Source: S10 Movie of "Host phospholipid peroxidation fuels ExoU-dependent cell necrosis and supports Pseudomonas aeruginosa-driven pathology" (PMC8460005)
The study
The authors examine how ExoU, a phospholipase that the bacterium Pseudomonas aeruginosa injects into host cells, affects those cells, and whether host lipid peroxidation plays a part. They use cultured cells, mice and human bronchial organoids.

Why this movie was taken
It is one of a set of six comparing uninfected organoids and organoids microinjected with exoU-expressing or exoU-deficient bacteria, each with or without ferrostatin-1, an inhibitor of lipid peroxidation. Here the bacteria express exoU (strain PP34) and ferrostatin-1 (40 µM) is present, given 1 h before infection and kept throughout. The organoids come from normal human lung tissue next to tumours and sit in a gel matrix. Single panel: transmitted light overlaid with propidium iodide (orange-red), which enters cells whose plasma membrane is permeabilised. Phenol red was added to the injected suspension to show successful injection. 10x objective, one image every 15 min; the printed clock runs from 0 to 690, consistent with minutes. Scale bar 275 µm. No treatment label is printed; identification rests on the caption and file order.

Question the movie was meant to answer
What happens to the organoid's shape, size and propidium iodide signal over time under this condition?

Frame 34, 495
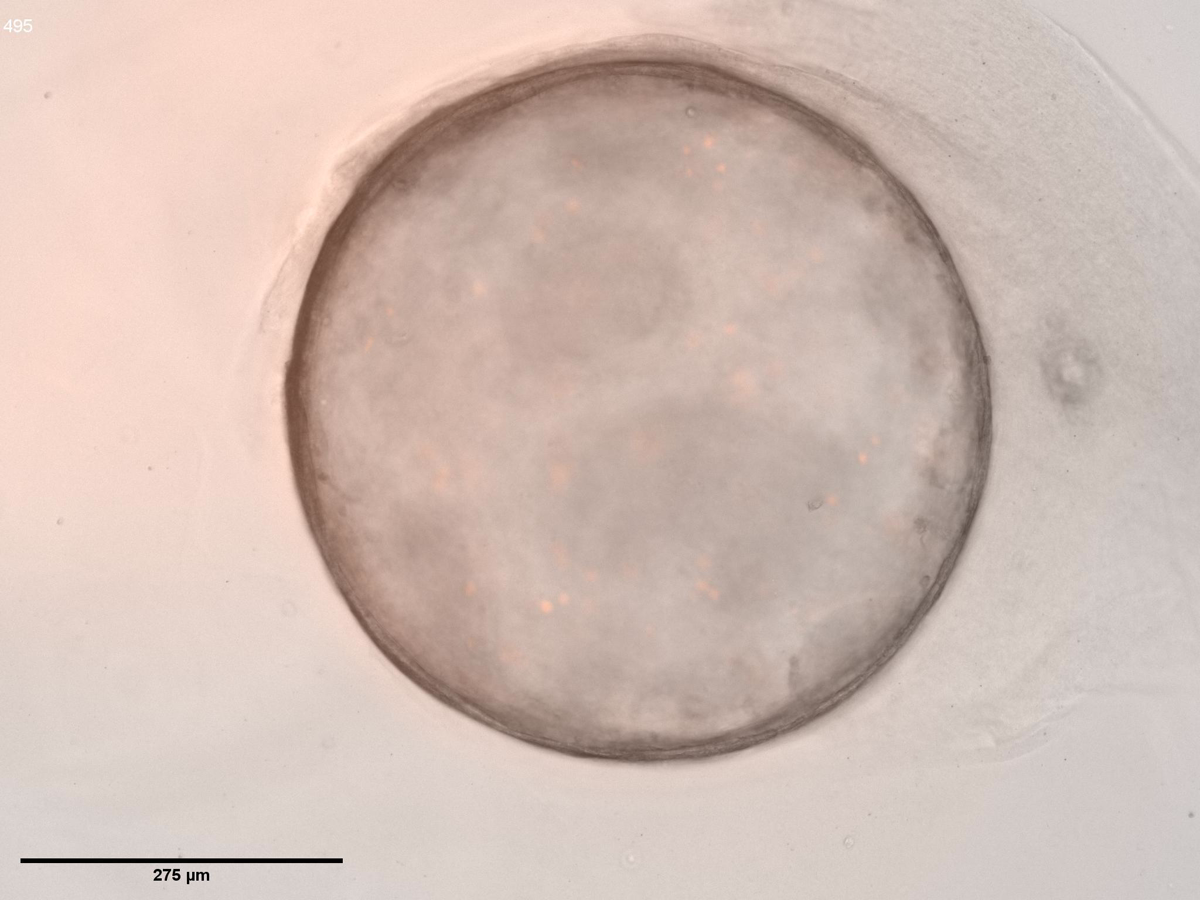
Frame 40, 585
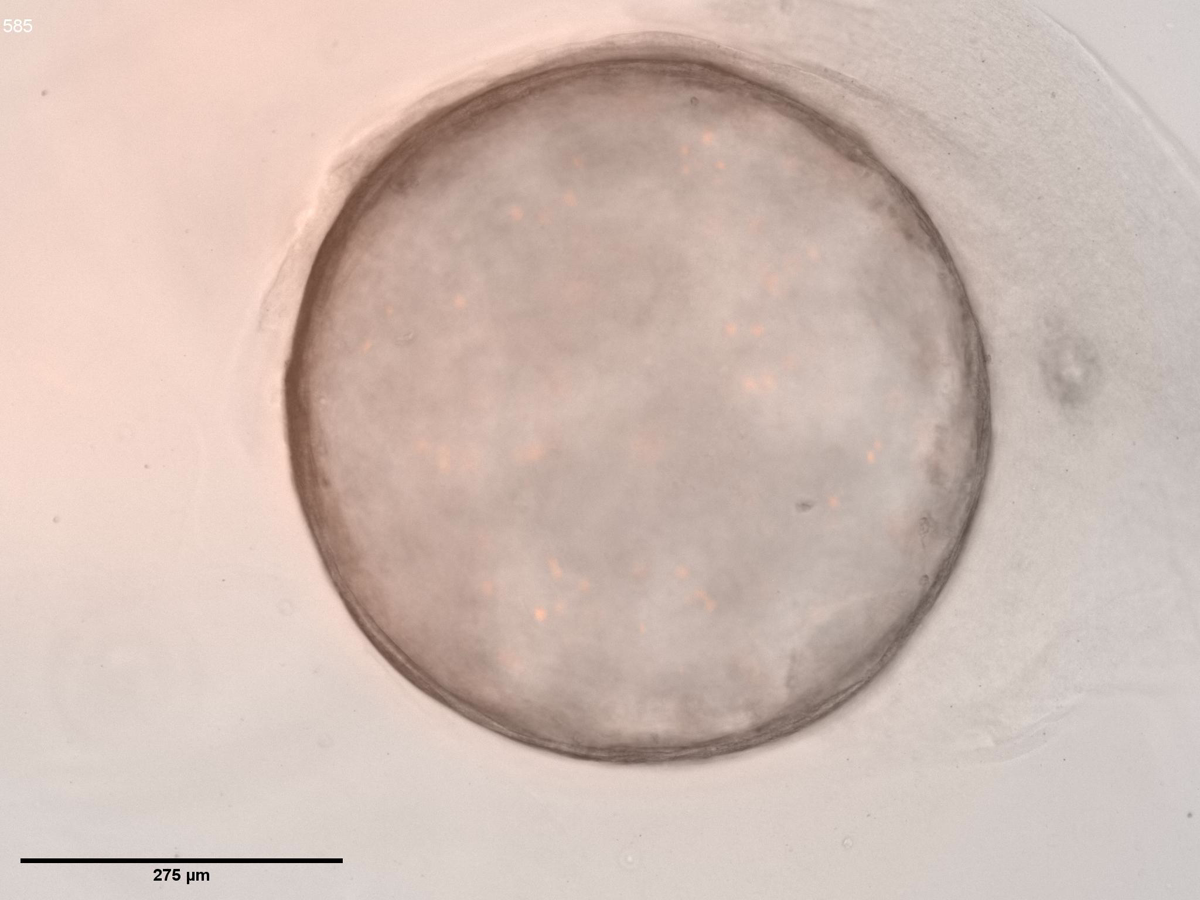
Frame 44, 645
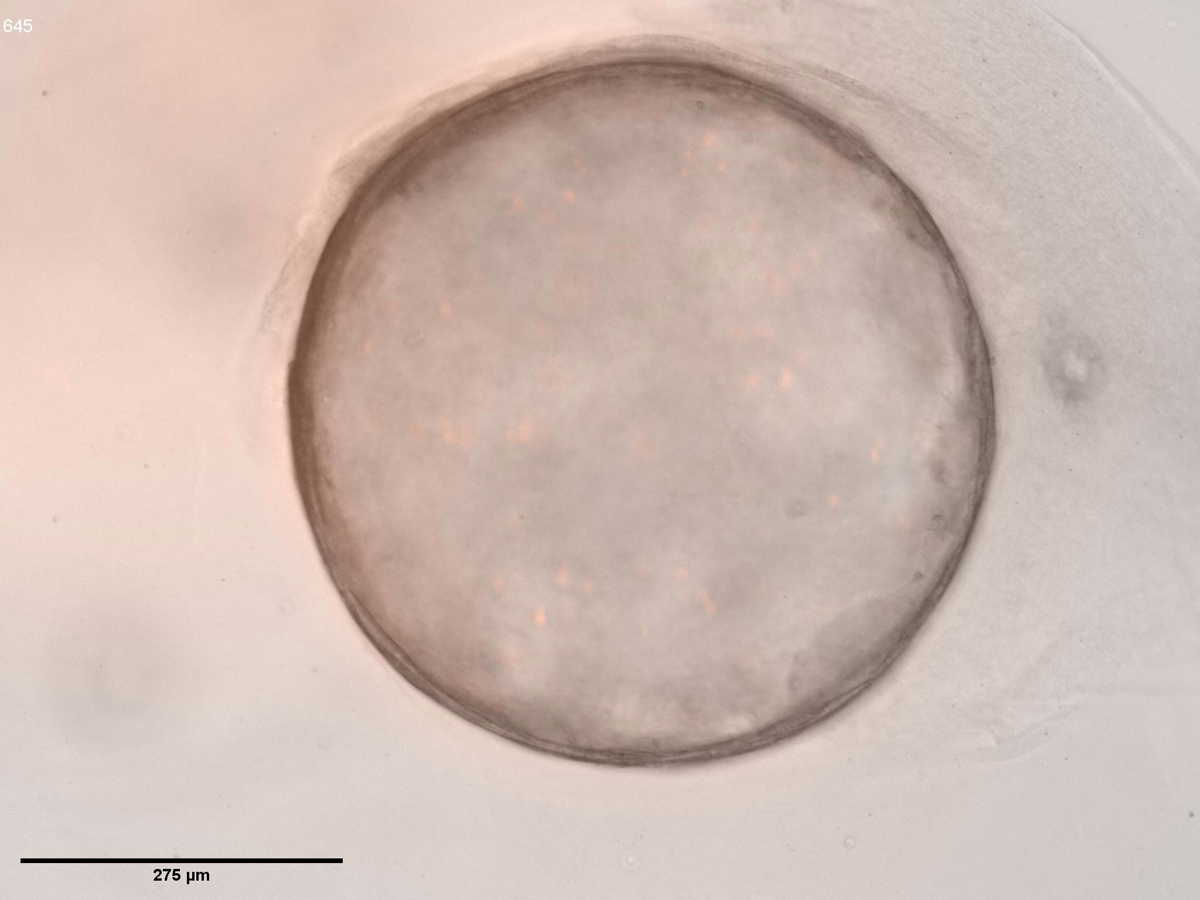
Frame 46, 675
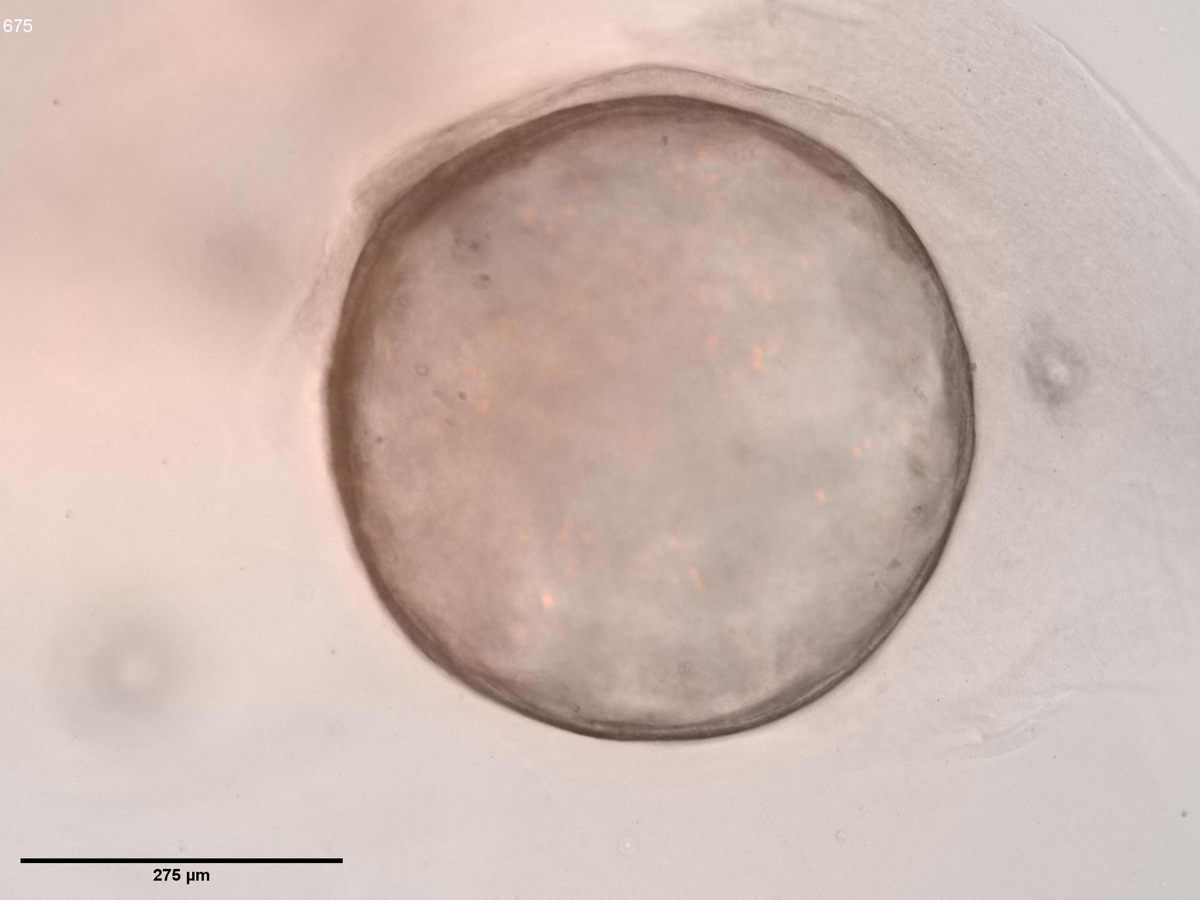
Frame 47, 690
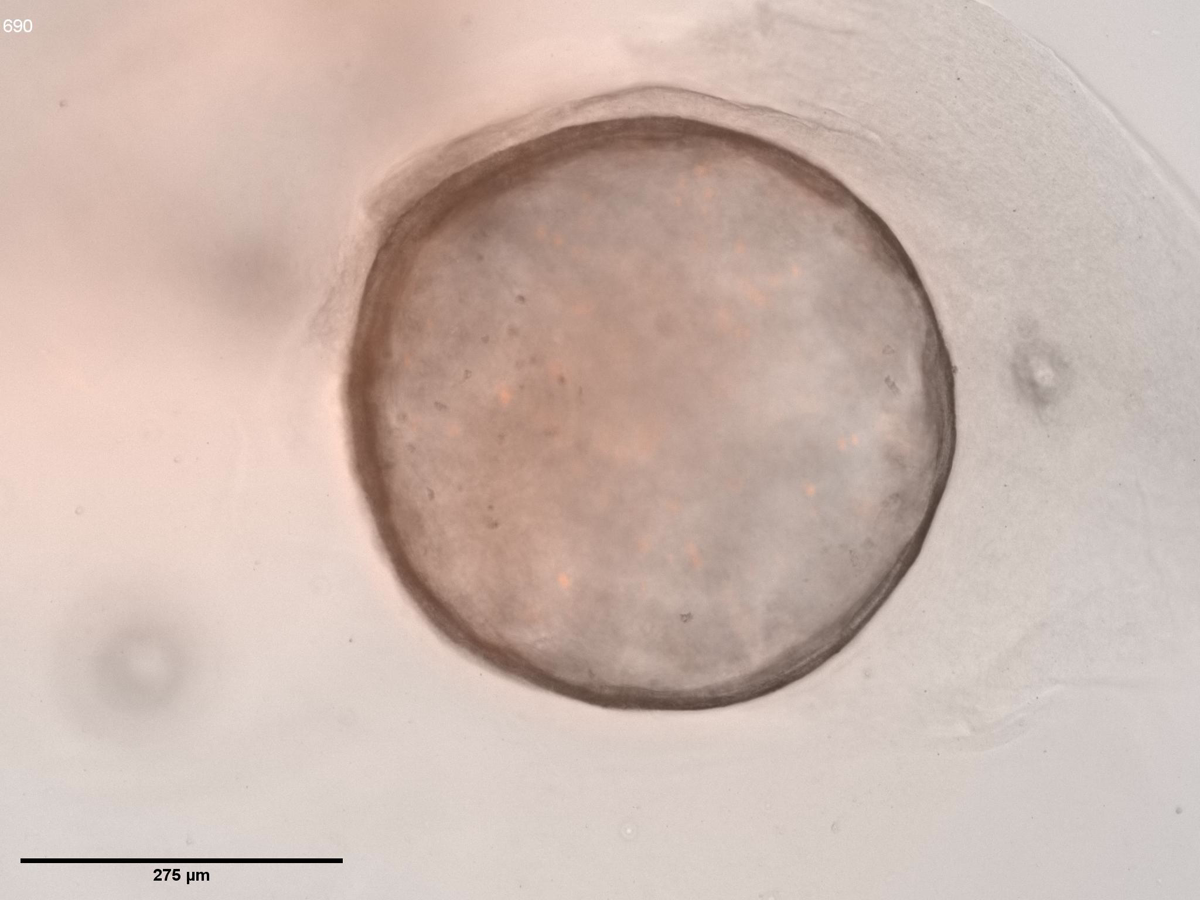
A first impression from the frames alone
A compact body darkens in the gel before collapse, possibly a bacterial colony growing outside the organoid. The frames show a faint ring-like blur from about clock 540 that becomes a roughly 100 µm dark disc with a brighter centre by 660-690, while nearby debris keeps its focus. It is separated from the wall by clear gel, so simple leakage does not readily explain it. Inference: a microcolony seeded by injection spill or by bacteria that escaped would darken at an accelerating pace. If so, the epithelium may also be exposed from its basal side, which in polarised epithelia is known to be more vulnerable to Pseudomonas. That would change how the injection experiment is read.

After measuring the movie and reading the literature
Likely bacterial colony grows outside injected lung organoid
In one of four movies of bacteria-injected lung organoids, a blurred body in the gel darkens exponentially, doubling about every 40 minutes and starting about three hours before the organoid shrinks, which is most simply a bacterial colony growing outside it, although its identity was not tested.

When an organoid is injected with Pseudomonas, the result is read as an infection of the lumen. In S10, one of four injected organoids, something also appears outside. What it is cannot be tested here: there is no bacterial fluorescence, z-stack, culture or outside antibiotic, and it does not repeat in the other five organoid movies.

What is seen is firm. A blurred body in clear gel at lower left adds darkness from 450-465 min, 3.4 then 5.6 SD above its earlier level, and reaches 5.8% by 690 min. Over frames 32-44 it doubles every 37-41 min in apertures from 40 to 115 px, while an empty gel patch stays flat. It then slows to 46-50 min, so it is not one clean exponential to the end. It began 75-90 min before the first reader saw it.

An old object drifting into focus is the main rival. Refocusing moves light around; it should shrink the blur, not raise total loss over twentyfold. The radius holding half the signal stays at 52-54 px from frame 35 to 47, and the centroid holds within about 2 px to frame 45. However, the core pattern does change, with early shape correlation only 0.72-0.86, so drift is disfavoured, not excluded. The colour is near neutral, unlike PI.

A growing colony fits best (about 75%). Organoids were collected after injection and re-seeded in fresh matrix, which could carry bacteria on the surface. Species and source are inferred. The wall retracts only from 660 min, about three hours later, so leakage at collapse did not seed it; an earlier small breach could have.

A tile scan found no growing gel body in the uninfected movies S7 and S8, nor in S9, S11 or S12; three slower hits in S7 and S8 lie inside the organoids. Absence from three other injected movies counts against routine spill. S9 has an outgrowth, but it is joined to the organoid and follows different kinetics. I therefore make no link to exoU. Basal attack and any part in the collapse are untested; the wall beside a second, ambiguous dark cloud retracts first, which is only suggestive.

Fig 4G prints the body at 11h45 without a label; the passages and review files searched do not discuss it, and S4 Fig is unrelated. The nearest paper opened reports Salmonella escaping about 45% of injected enteroids, controlled with gentamicin outside. What remains new is one probable P. aeruginosa case with a growth rate and an early start: a caution for the method, not a new mechanism.

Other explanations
1. Pre-existing object drifting into focus, about 8%. For: core pattern changes (early shape correlation 0.72-0.86) and sharpens late. Against: the integrated signal rises over 20-fold in every aperture up to 115 px while the 50% radius stays 52-54 px; refocusing redistributes light rather than adding loss. A stack is needed to exclude it.
2. Plume, debris or leak from the organoid, about 7%. For: a second dark cloud touches the flank and deepens during shrinkage. Against: clear gel between, no spreading, no PI colour, over 3 h early. An earlier small breach that seeds bacteria is not excluded.
3. Another microbe (contaminant), about 6%. Kinetics cannot name the species; only 2 uninfected movies speak against it.
4. Bubble, precipitate or dirt, about 4%. A bubble could give a bright centre; steady doubling is not expected, and the body moves with nearby debris when the gel is pulled.
5. Illumination or compression artefact: very unlikely, since the empty gel aperture stays flat.

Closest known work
Nearest: PMC7844539 (opened). Salmonella microinjected into Matrigel-embedded enteroids. Same: bacteria get outside injected organoids (about 45% in the barcoded assay), and gentamicin was added to the surrounding medium to suppress their growth. Differs: other bacterium and tissue, and escape through the epithelium. Left as new: one probable P. aeruginosa case in gel, with a measured doubling time and a start before the organoid shrinks.
PMC3320588 (opened): P. aeruginosa uses different receptors on apical and basolateral airway surfaces; makes basal attack plausible, no organoids in gel.
PMC10449475 (opened): airway organoids microinjected with M. abscessus, citing the source paper; passages read describe bacteria in the lumen.
PMC7524385 (opened): review, calls microinjection tedious and requiring precise technique.
PMC11649544 (abstract only): P. aeruginosa invades and grows within human airway organoid epithelium.

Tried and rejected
- Focus drift: tested by aperture series, enclosed-signal radius, centroid and debris; disfavoured, not excluded.
- Diffraction-ring radius: too intermittent to use.
- S9 as a repeat: rejected. No tile hits; its area jumps from 17,900 to 56,400 um2 in 30 min and then grows slowly to 97,800 (mask cut on the left), and a neck joins it to the organoid, so herniation is equally possible.
- Link to exoU: rejected as a claim. The S9 body is a different thing, and only two exoU-deficient movies exist.
- Upper-left cloud as a second colony: doubling 26-66 min depending on region and fit, contaminated by wall motion; left open.
- Wall detection failed at some angles; sector medians used.

